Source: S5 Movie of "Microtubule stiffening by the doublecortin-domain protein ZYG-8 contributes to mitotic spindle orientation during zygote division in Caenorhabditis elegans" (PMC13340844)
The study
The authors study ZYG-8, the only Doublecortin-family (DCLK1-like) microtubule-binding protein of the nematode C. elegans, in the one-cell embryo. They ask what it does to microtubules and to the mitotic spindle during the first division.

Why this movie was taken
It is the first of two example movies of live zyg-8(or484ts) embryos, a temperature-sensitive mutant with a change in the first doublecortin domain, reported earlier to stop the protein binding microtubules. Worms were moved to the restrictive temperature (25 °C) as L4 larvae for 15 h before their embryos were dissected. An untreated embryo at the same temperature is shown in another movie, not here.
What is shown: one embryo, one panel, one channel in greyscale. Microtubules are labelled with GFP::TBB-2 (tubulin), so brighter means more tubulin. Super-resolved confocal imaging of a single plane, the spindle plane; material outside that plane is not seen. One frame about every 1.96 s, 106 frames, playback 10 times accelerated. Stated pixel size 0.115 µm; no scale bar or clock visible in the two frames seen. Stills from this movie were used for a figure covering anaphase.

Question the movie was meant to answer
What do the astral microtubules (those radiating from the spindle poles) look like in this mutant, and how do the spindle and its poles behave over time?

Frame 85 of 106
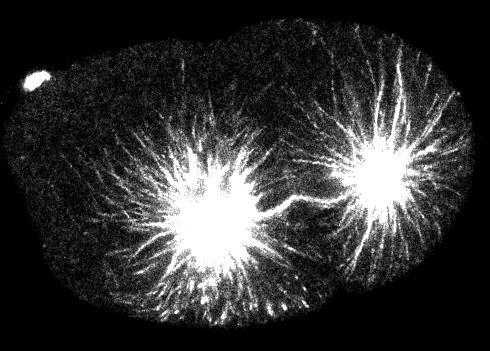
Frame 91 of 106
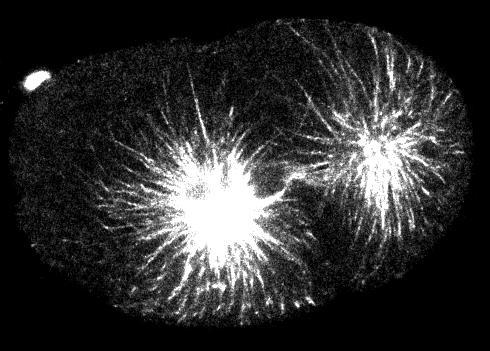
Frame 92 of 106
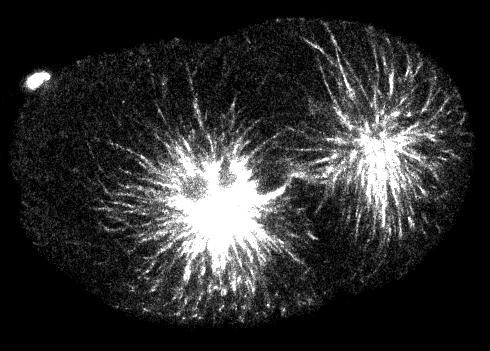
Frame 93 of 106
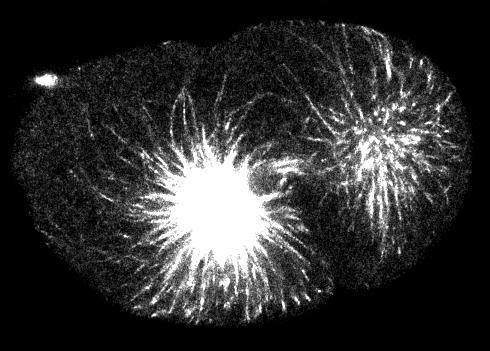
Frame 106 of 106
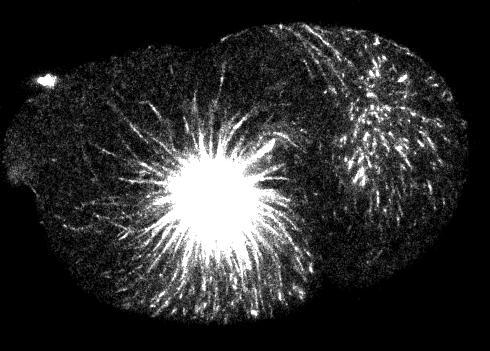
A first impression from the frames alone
The last bundle folds at one localised kink and keeps that fold after its posterior limb disappears. A thick bundle that is nearly straight at frame 79 develops a sharp fold by frames 85-92. After the focus step at frame 93, a folded limb is again visible at frames 94-106 while the posterior limb is lost. A uniform elastic bundle under end compression should bow smoothly and spring back once one end is freed. A persistent fold suggests a weak hinge (for example the edge of the overlap zone), permanent lattice damage, or something holding the apex.

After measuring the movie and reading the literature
Last spindle bundle kinks; lasting fold not shown
In one dividing worm embryo, the last prominent bundle of filaments between the spindle poles bends sharply at its midpoint as it moves sideways, possibly pushed by the closing cell membrane, but the folded bundle seen after a focus jump is probably a different one, so the movie does not show a fold that lasts after one end is freed.

What cannot be tested comes first. There is no membrane label, no z-stack, and no second embryo at this stage: 0 of 5 other movies reach it. The cause of the kink is therefore inferred, and nothing here can be assigned to zyg-8.

Seen, in 1 of 1 embryo: as the first division ends, the bridge shrinks to one prominent bundle in the imaged plane, and between frames 80 and 89 it acquires one sharp kink, from about 15 to 55 degrees, better described by two straight limbs than by a bow in 6 of 6 frames from 83 to 88. The poles approach by only about 2%, while the apex moves from 1.8 um below the pole-pole axis to 1.2 um above it.

I read this as an off-centre furrow sweeping the midzone upward and pressing on the last bundle, at about 60%. In favour, tubulin is lost from the cytoplasm below, and one lower bundle bent at nearly the same place, moved up and was lost a few frames earlier. Several measurements speak against it. The kink leaves the line joining the two notches (0.4 to 1.7 um away) but stays on the mid-plane between the poles, as expected if the overlap is the bend site. The visible notch does not deepen. Strands above rise too, so some of the motion is shared. The local arc/chord ratio rises. A soft hinge at the overlap is thus open, as main cause or as helper.

The claim that the fold outlives its posterior limb is not supported. Frame 93 is the largest image discontinuity of the movie: the posterior aster drops out and the anterior one brightens, while the outline moves at most 0.6 um by frame 94. Frame 93 shows two bundles. The kinked bundle at 12.5 um is followed by a weaker band at 13.3 um, and the bright fold of frames 94-106 is another band near 15.5 um. A faint band there is present before the step in 5 of 5 profile lines at frames 90-91, but only 3 of 5 at frame 92, so a different bundle is likely (about 75%), not certain. The first posterior limb had dimmed with its aster, so release of an end was never shown.

The paper does not discuss this: Fig 5 stills end near frame 36, Fig 6 concerns fixed astral microtubules, Fig 8 spindle position, and the text warns of out-of-plane movement in these mutants. Furrow-driven sweeping of the midzone is known in the AB cell and off-centre ring closure in the zygote. What is left as new is one kinked bundle in one mutant embryo.

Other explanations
(1) Weak hinge at the overlap, bent by end-compression: about 20%. For: kink within 0.08 um of the pole mid-plane in frames 86-92, sharp shape, rising local arc/chord. Against: poles approach only about 2% and the apex crosses the axis. A hinge bent by a lateral push is included in the best explanation and is not separable from it.
(2) Lattice damage or permanent set: under 5%. Needs one bundle followed after release; identity is not secure across frame 93.
(3) Projection of an out-of-plane curve, or rotation: about 10%. The posterior pole leaves the plane, so angles are in-plane projections; but the bend is already 40 deg at frame 85 with both limbs bright.
(4) Reforming anterior nucleus pressing on the anterior limb: about 5% as main cause. A dark round zone sits just above that limb in frames 88-93.
(5) Effect of the zyg-8 mutation on midzone stiffness: cannot tell; no control reaches this stage.
(6) For the later fold, same bundle seen at a new focal height: about 25%. The faint pre-step band is missing in 2 of 5 lines at frame 92.

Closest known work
Nearest: PMC6983721 (opened): in C. elegans the asymmetric furrow of the AB division sweeps the midzone to one side; the first-division furrow is only slightly asymmetric (1.7) with a central midbody. Same: furrow-driven sideways movement of the midzone. Left as new: a sharp kink in the last in-plane bundle of a zygote (1 embryo, mutant), cause untested.
PMC10709429 (opened) and PMC12013513 (opened): off-centre ring closure in the zygote, tuned by anillin. Same: unilateral furrow in P0. Differs: the passages read do not describe midzone shape.
PMC4557309 (opened): central spindle recovers from excess tension. Differs: tension, not bending.
PMC10775986 (abstract only): crosslinkers prevent meiotic spindle bending. Different spindle.

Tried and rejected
My first argument that the bundle path does not lengthen used straight pole-apex-pole lines (20.3 to 19.8 um). It ignores the true limb shape, and the traced arc/chord ratio rises instead, so I no longer use it. Notch depth as a measure of furrow advance: stays 16-25 px, no support. Kink on the notch line: fails to hold over time. Lateral slip at frame 93: rejected by outline registration. Automatic tracing of the later fold: noisy in 94-101 (31-73 deg), fails at 98 and from 102. Repeat in five movies: none reaches the stage. Duplicated frames: none, all neighbour correlations below 0.95.

